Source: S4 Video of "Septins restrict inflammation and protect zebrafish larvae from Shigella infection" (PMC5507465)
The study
The authors inject Shigella flexneri into the hindbrain ventricle of zebrafish larvae 3 days post fertilization, follow the bacteria and the host's neutrophils in the living animal, and test what septins do in the infection by depleting them with morpholinos.

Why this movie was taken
It is the control-morpholino larva, for comparison with a Sept15-morpholino larva filmed in a separate movie. The larva is lyz:dsRed (neutrophils red) and received a low dose (0.5–3.0 x 10^3 CFU) of wild-type S. flexneri M90T expressing GFP (bacteria green). Three panels appear to show the same field: green channel (left), red channel (middle), merge (right). The white outline is drawn on and not labelled; it presumably marks the larva's contour. Fluorescent stereomicroscope, one frame every 15 min for about 45 h; the printed clock (hpi, hours post infection) runs from 00:00:00 to 00:45:15, read as 45 h 15 min. No scale bar is visible.

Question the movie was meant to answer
In a control larva, how do the amount and position of the bacteria and of the neutrophils change over about two days after injection?

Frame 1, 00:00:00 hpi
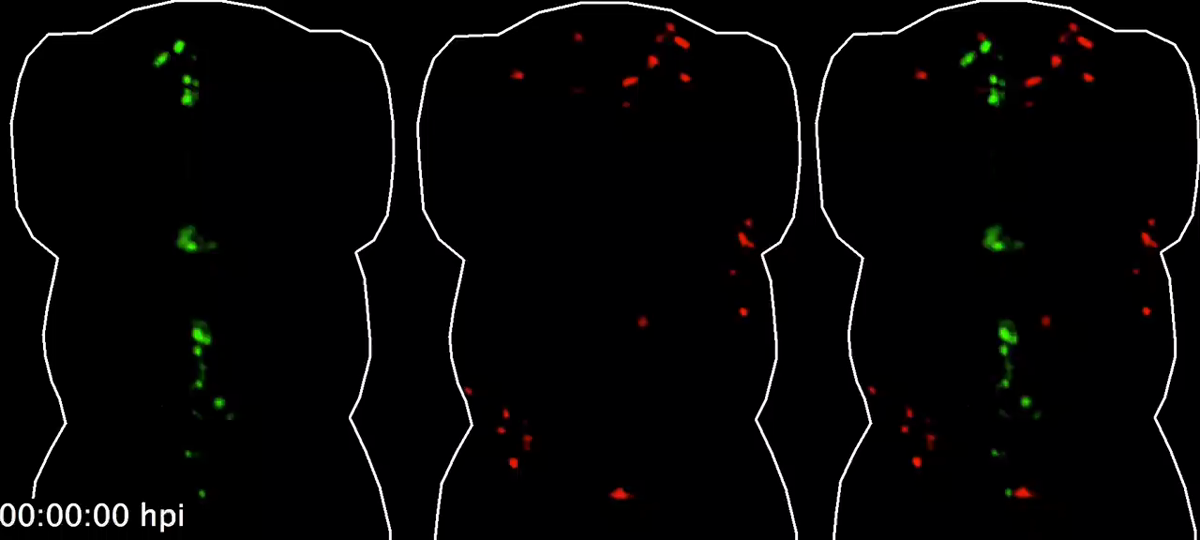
The system is a small bacterial inoculum facing the innate immune system inside the brain of a living larva. *Shigella* injected into the hindbrain ventricle enters a fluid-filled cavity continuous with the other brain ventricles, and at this age the larva relies on innate immunity. In other zebrafish work, macrophages and neutrophils both engulf *Shigella*, bacteria can persist inside macrophages, and neutrophils scavenge infected macrophages that die (PMC3764221); here only neutrophils are labelled, by lyz:dsRed, so any macrophage contribution is unseen. Septins are cytoskeletal GTPases that cage cytosolic *Shigella* and slow its growth in cultured cells (PMC4931556). This control larva, with septins intact, sets the baseline: can neutrophils find and clear the dose, and do they then disperse?

At the start, GFP bacteria lie in separate clusters strung along the midline, from what is probably the front of the head back toward the trunk. That pattern suggests the inoculum has spread through the connected ventricles, although the outline does not show their walls. Roughly twenty neutrophils are visible, mostly in groups at the front of the head and along its sides. The two largest bacterial clusters have almost none on them; one neutrophil sits near the rear cluster, and another adjoins a small bacterial spot farther back. Recruitment to the main bacterial deposits is therefore not yet evident, and these cells probably reflect the resting distribution.

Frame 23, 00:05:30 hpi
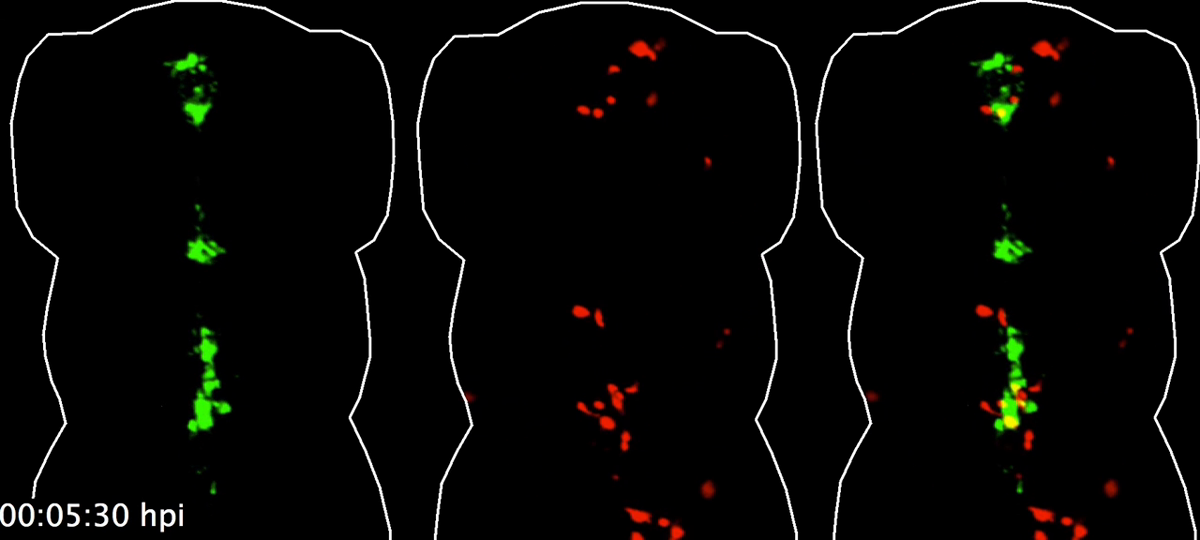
The larva's neutrophils are now being recruited to the infection while the bacteria are still gaining ground. Through about 1:45 hpi most neutrophils remain along the flanks. From about 2:30 to 2:45 they gather along the midline, and the sides of the head empty by 5:30, which supports reading the starting pattern as a pre-recruitment one. Fresh neutrophils meanwhile appear at the trunk edge of the field from about 4:15, so the larva is also drawing cells from outside the head. They are probably following bacterial products and host chemokines.

Recruitment is uneven. Neutrophils crowd the rear bacterial column, overlapping it persistently from 3:45, and also reach the front cluster, but the middle cluster gets only one brief neighbour. Overlap fits engulfment, though a stereomicroscope cannot separate uptake from cells lying above or below bacteria.

Meanwhile *Shigella* GFP brightens and spreads, roughly doubling in total since the start, and the rear spots merge into a near-continuous mass. This probably reflects replication outpacing killing, perhaps with bacteria gathering inside phagocytes. A small deposit behind that mass, met by neutrophils at 2:45, has since mostly faded; local clearance or removal by carrying cells could explain it.

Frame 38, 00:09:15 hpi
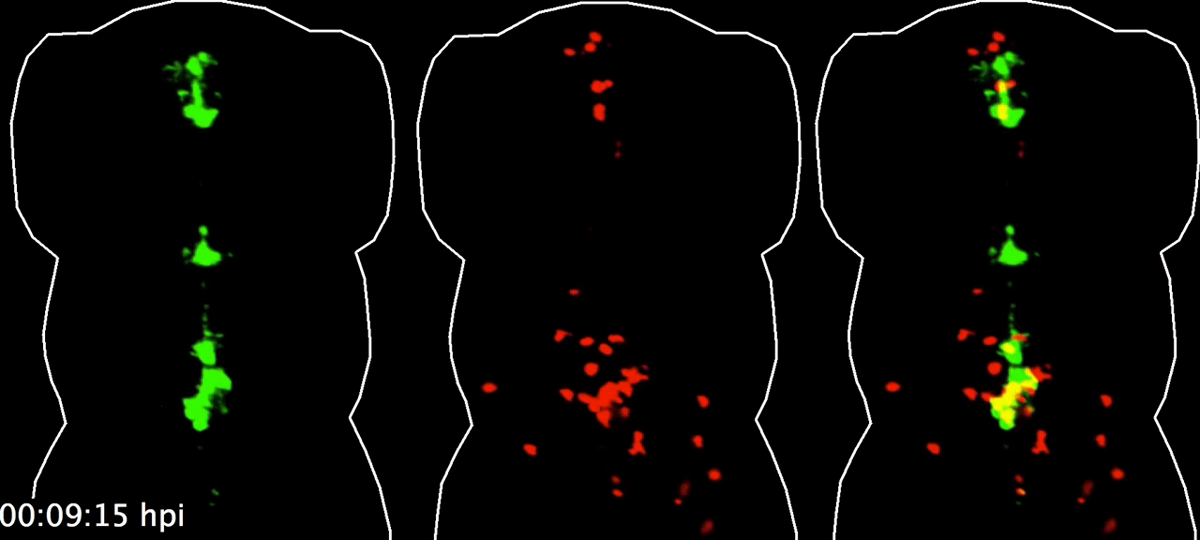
The larva is now sending a larger wave of neutrophils into the infected region, but *Shigella* still holds its ground. Neutrophils already overlap about half of the rear bacterial mass by 6:15–7:30 hpi. By 8:00 to 8:30 many more occupy the tissue beside and behind it, and by 9:15 these surroundings thin while a dense knot covers well over half of the mass. That order, flanks first and midline next, is direct support for inward recruitment. The new cells probably come from circulation or from blood-forming tissue farther back, drawn by a chemokine signal that rises with bacterial load and with the neutrophils already there.

The rear mass nevertheless broadens until about 8:15 and then roughly holds, and the front deposits fill in, so replication probably still matches or exceeds killing; bacteria packing together inside phagocytes could add to this. The middle cluster becomes compact and receives only brief visits, near 6:30, 7:30 and 8:30, so bacterial signal alone does not predict recruitment; tissue access may differ.

Behind the rear mass, GFP is again visible by 6:00, but slightly behind the small deposit that had faded. It overlaps neutrophils at 8:00 to 8:45, then dims. Bacteria moved by a phagocyte would explain a new position as well as regrowth would.

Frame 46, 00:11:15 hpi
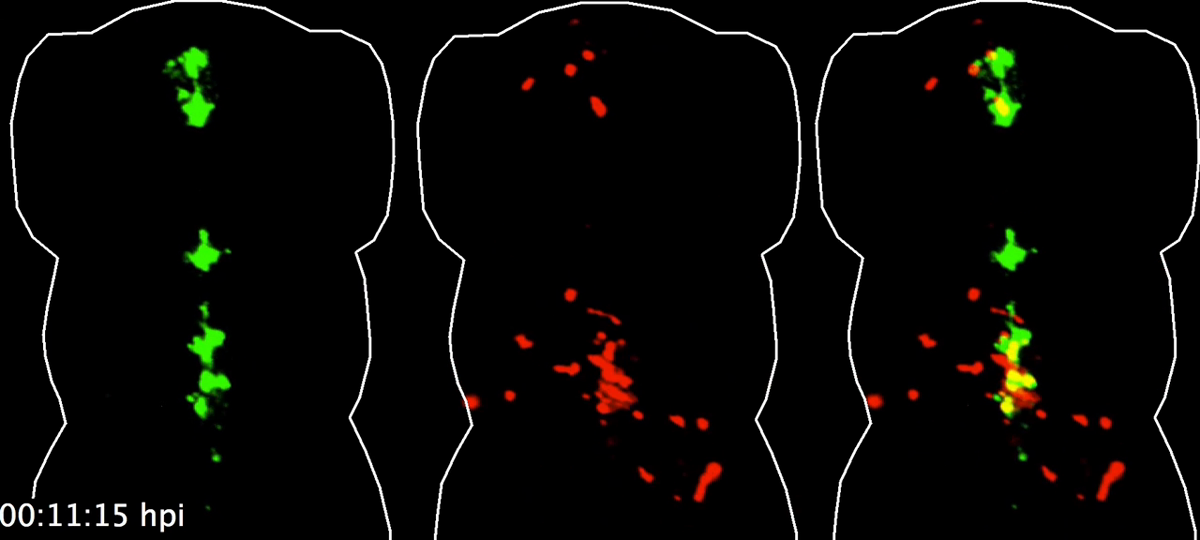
The rear *Shigella* mass now begins to break up beneath its neutrophils, but the bacteria shift forward as much as they decline. Through 10:00 the rear mass is still broad. By 10:30 it has thinned and begun to break up, and by 11:15 its hindmost lobe, the part most heavily covered by neutrophils, has lost about 40% of its GFP area. Over the same two hours the forward lobe enlarges by more than half, so the larva's total bacterial signal hardly changes. The neutrophil knot persists and stretches forward along the column, while cells around it change position from frame to frame, consistent with continuing traffic.

Engulfment and killing may explain part of the loss at the back, with GFP quenching in acidic phagosomes or masking by overlying cells as alternatives. The matching gain ahead suggests that growth or transport, perhaps inside moving phagocytes, makes up for it.

The other deposits offer a useful comparison: the middle cluster, with neutrophils passing nearby at 9:30 and 10:15 but not settling, grows slightly, and the front cluster, with only a few neutrophils, also enlarges a little. Small GFP spots still come and go behind the rear mass, so clearance there remains incomplete.

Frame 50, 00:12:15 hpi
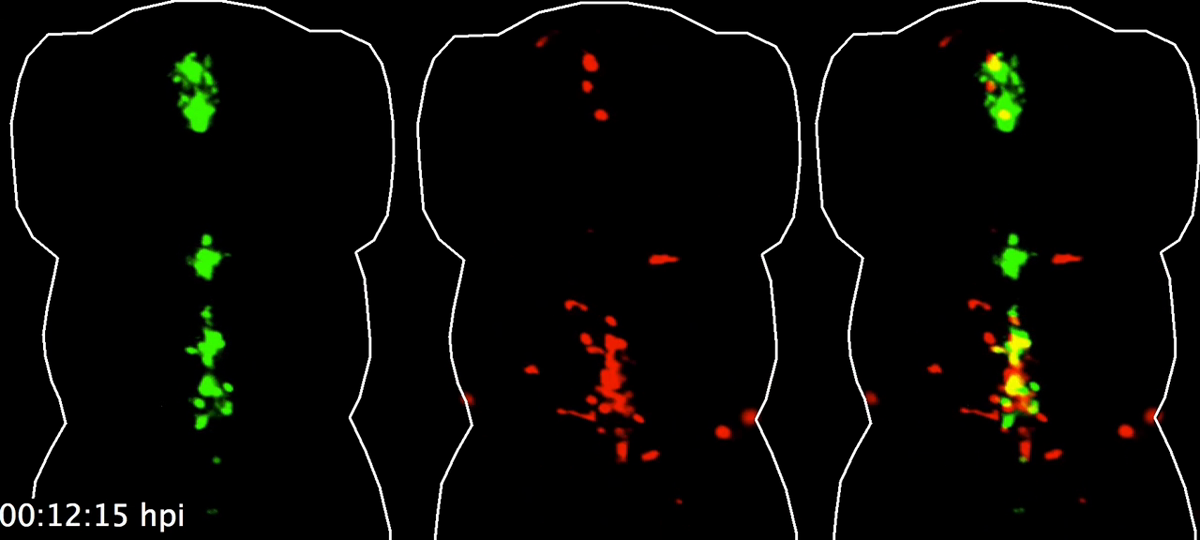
*Shigella* reaches its greatest extent so far as neutrophils extend their attack forward along the rear column. From 11:45 the knot of neutrophils overlaps the forward lobe persistently, not just the rear one. Fewer neutrophils lie along the posterior flank by 12:15 and two are close to the midline, which suggests continued inward recruitment, although 15-minute sampling cannot link individual cells.

The rear bacteria are being broken up rather than eliminated. The forward lobe looks somewhat narrower, while bacteria behind it separate into several small clumps around the neutrophils, with little change in their combined area. This fits uptake into different phagocytes, or dispersal of a loosened aggregate.

The gain comes mainly from the front cluster, where GFP spreads into more specks and its area grows by about a quarter in the hour. Three neutrophils hold nearly fixed positions there from 12:00, covering only about a fifth of the bacteria, so local growth probably outpaces these few cells. The middle cluster is unchanged; a neutrophil at its level by 12:15 remains well to one side.

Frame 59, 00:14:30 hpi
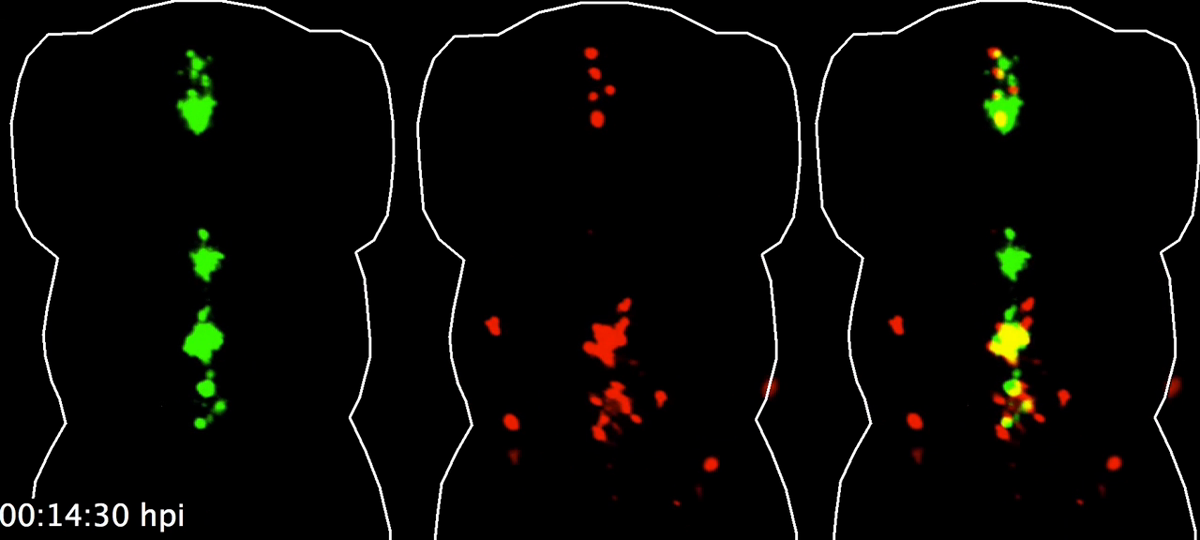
The larva's neutrophils are now concentrating into clusters around *Shigella*, and the rear infection is separating into two foci. From 12:30 the continuous knot divides, and by 14:00 a compact neutrophil mass covers the forward bacterial lobe while a looser group surrounds the small clumps behind. This resembles neutrophil swarming, in which cells at a focus attract others; irregular and elongated cells beside the knot at 13:30–13:45 fit active migration.

The forward lobe becomes rounder and broader, so its earlier narrowing was not lasting clearance. Bacteria may be replicating, or infected phagocytes may be packing together. The rear clumps remain sparse, consistent with partial killing or with bacteria shifting forward.

In the front cluster, neutrophils increase from three to about five, and bacterial area falls by about a quarter from its maximum at 12:30–12:45. By 14:30 the bacteria at its anterior end thin to specks while its posterior part stays bulky. This is the first sustained fall there, so killing may have begun, though packing together would also shrink the area. The middle cluster persists despite a neutrophil briefly touching its anterior tip at 14:00. The far posterior spot disappears after overlapping a neutrophil from 13:30 to 14:00, but it has returned before.

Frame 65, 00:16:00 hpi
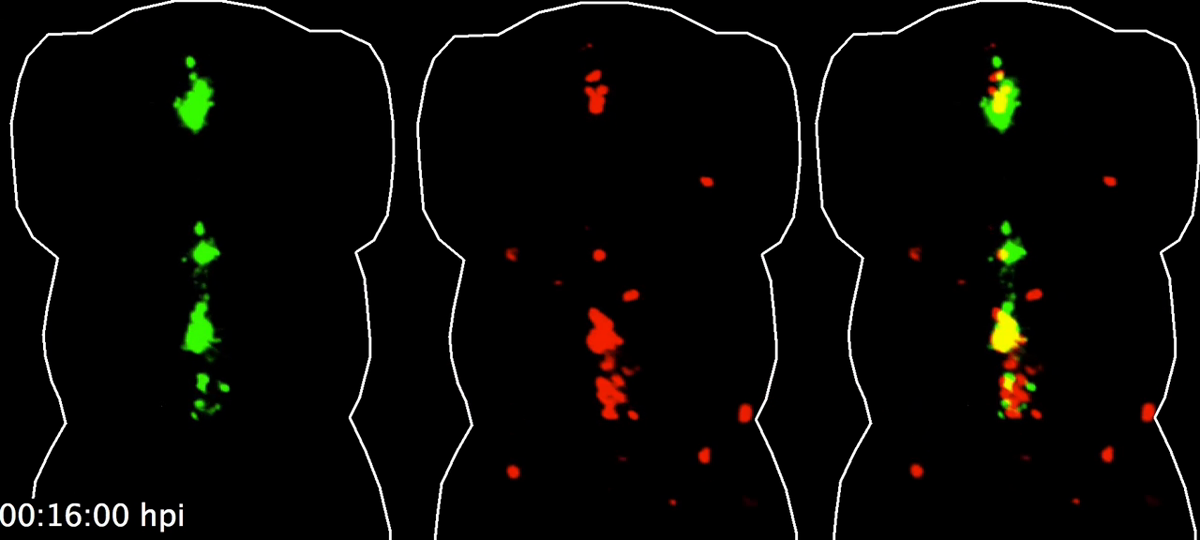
A single neutrophil has now crawled onto the middle *Shigella* cluster, largely ignored until now. It reaches the cluster's posterior edge at 15:00 and is on its side by 16:00, moving steadily toward the head. The cluster becomes smaller over the same hour, while faint GFP specks appear between it and the rear focus. This cell may be loosening or engulfing bacteria, but unlabelled macrophages or drainage through the ventricle could also contribute, so contact does not establish the cause.

Farther back, the rounded rear clumps break into specks from 15:00 among densely packed, sometimes elongated neutrophils, consistent with uptake and partial killing. The forward lobe narrows but stays bulky under its neutrophil cover, and the two neutrophil groups nearly rejoin, so their separation was not stable.

At the front, neutrophils converge from a loose line onto the main bacterial mass. Specks at its anterior end dwindle while the mass fills out forward, which suggests bacteria gathering there, perhaps inside phagocytes, more than net clearance.

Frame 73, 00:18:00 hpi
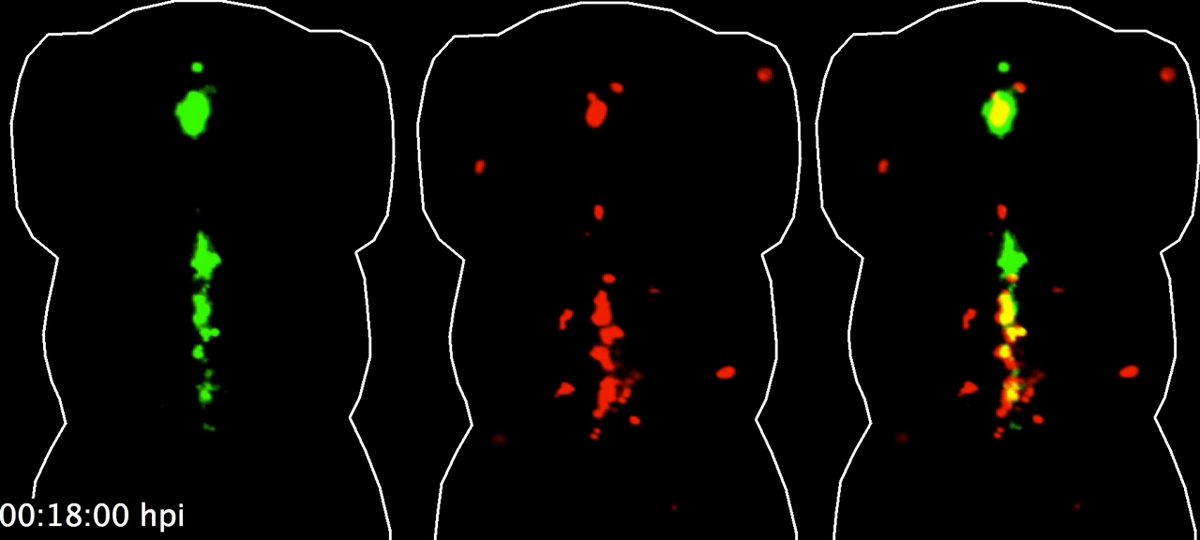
The neutrophil swarm on the forward lobe of the rear infection is now loosening, and the *Shigella* mass is breaking up with it. Both stay compact until 16:45, turn ragged at 17:00, then stretch along the midline toward the head; by 18:00 the neutrophils form smaller groups, most still overlapping GFP clumps. This matching fragmentation suggests that much of the GFP is in or attached to neutrophils. Curved and branched neutrophils appear beside the column from 16:45, consistent with active crawling, though whether they are arriving or leaving is unclear.

The neutrophil on the middle cluster does not stay: it continues to the anterior tip by 16:45 and lies ahead of it by 18:00. The cluster then grows by about a third, while the forward lobe behind it loses a similar area. That balance favours bacteria moving headward, free or carried by phagocytes, over killing of the forward lobe, though regrowth in the middle could contribute.

At the front, neutrophils coalesce within a bacterial mass that rounds up without obvious net loss, probably as infected phagocytes and bacteria pack together.

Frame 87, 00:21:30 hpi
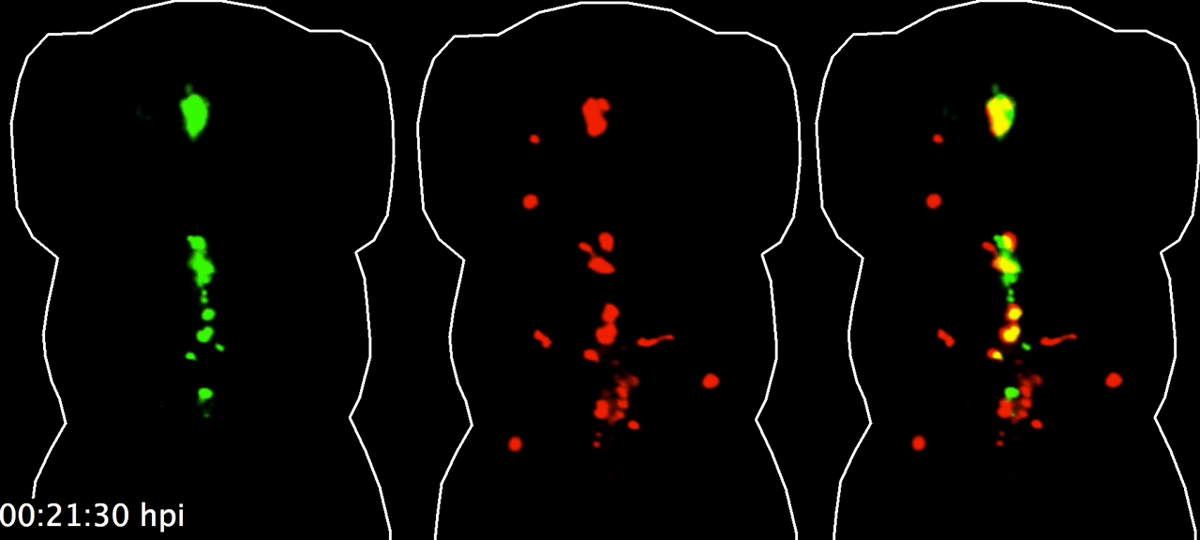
The neutrophils have now engaged the middle *Shigella* cluster, the deposit they had mostly passed by, and bacterial signal is falling at the front and rear. From 18:30 the neutrophil column reaches forward to the cluster's posterior edge. They overlap it from 19:15 and still do at 21:30, while its GFP narrows and becomes lobed with little net loss. Several cells are involved this time, consistent with a local swarm spreading headward from the rear focus, though separate recruitment is possible.

In the rear column, GFP shrinks to a few rounded spots. The forward ones remain tightly matched to neutrophils, as expected if bacteria are held inside or against them. Farther back, the neutrophil group swells at 19:15, then becomes small, uneven pieces, mostly without GFP; some may be dying cells or debris, though focus could mimic this. One bacterial spot persists there, largely uncovered from 21:00.

At the front, neutrophils merge over most of the bacterial mass by 21:00, and its anterior satellite fades from 19:45. The mass ends about 30% smaller as neutrophil cover roughly doubles, which fits killing in contact with neutrophils, although refocusing when the field was re-centred at 19:30 may exaggerate the drop. Elongated cells along the flanks suggest that migration continues.

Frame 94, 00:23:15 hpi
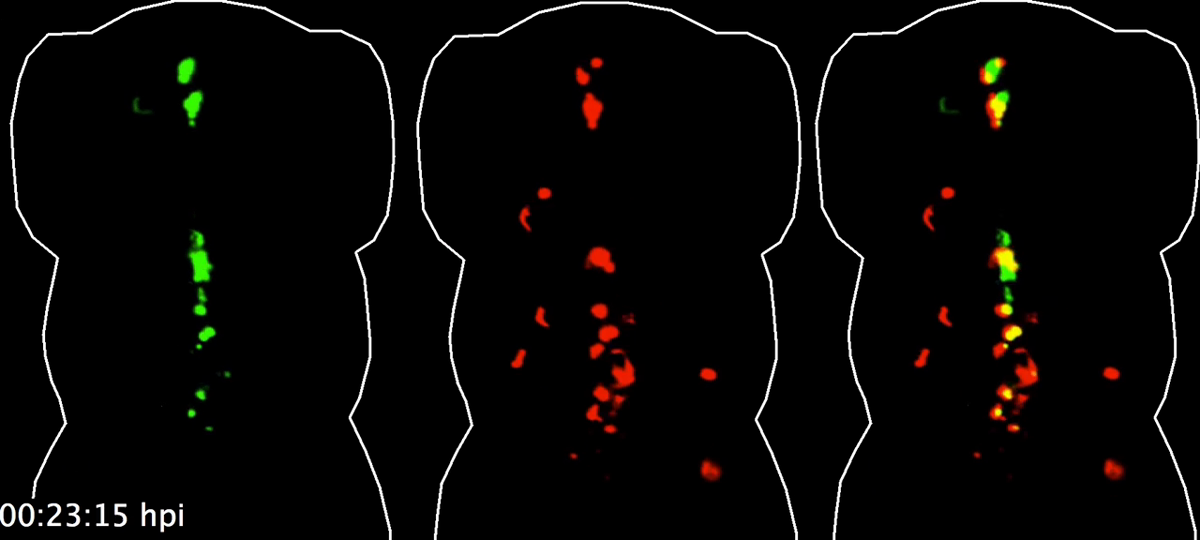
The neutrophil-held bacterial mass at the front of the head has come apart, so containment there is not secure. *Shigella* GFP extends forward at 22:00 and forms specks ahead of the neutrophils by 22:30. Neutrophils then overlap these specks from 22:45, and by 23:15 two infected foci remain. Because bacteria appear ahead first, neutrophils probably did not carry all of them; release from dying phagocytes, drift in ventricular fluid or unlabelled macrophages could explain the spread. Off to one side of this mass, a faint bent strip of GFP, present since about 19:30, brightens from 22:30 with no neutrophil on it. Bacteria inside an unlabelled macrophage, or lining a tissue boundary, would fit.

At the middle cluster, separate neutrophils draw into one compact knot by 22:45–23:00, yet GFP persists with little net loss. Contact is firmer, but killing is not evident.

In the rear column, the previously uncovered spot breaks into specks by 22:30, and most remaining specks then overlap neutrophils, consistent with uptake. The neutrophil fragments persist there until 23:00, which favours dying cells over a brief focus artefact. A larger irregular body among them at 23:15 may be newly arrived neutrophils, since elongated cells keep moving nearby.

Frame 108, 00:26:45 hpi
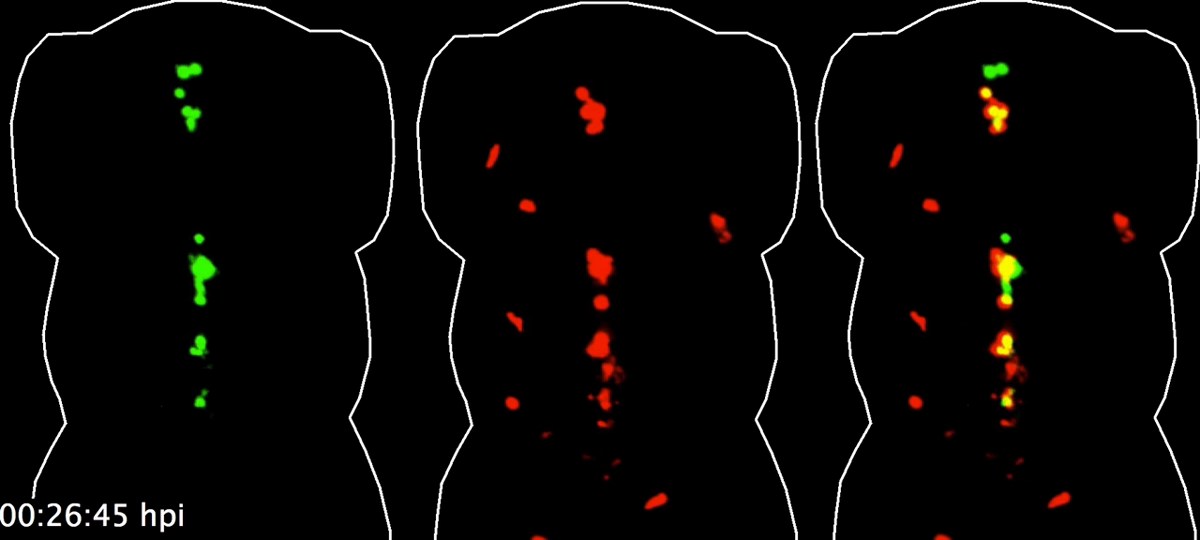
The rear focus appears to be turning over its neutrophils, while *Shigella* survives in small pockets. Irregular, branched neutrophils pack together at 23:45 and form a nearly continuous column by 25:00, supporting my suggestion of new arrivals. The column breaks into pieces from 25:30, and by 26:45 its posterior part is small and dim. Death of neutrophils after engaging bacteria is likely, though some may have crawled away. Rear GFP specks are faint at 25:00–25:30, but discrete spots are visible again by 26:15, so killing is incomplete.

At the front, the anterior bacterial focus loses its neutrophil cover and by 26:15 sits exposed. A smaller spot beside it stays matched to a neutrophil, as expected if that cell holds bacteria, so containment has become patchy. The bent GFP body off to the side contracts into a compact oval at 24:00 and is gone by 25:15, still without a neutrophil. So quick a change of shape fits an unlabelled phagocyte rounding up around bacteria, and its end could be killing or departure.

The middle knot persists, briefly gaining cells ahead of it at 25:00 and 26:15, yet its bacteria round up without clear net loss. Scattered neutrophils reappear along the head's flanks by 26:45; these may be patrolling, arriving or dispersing.

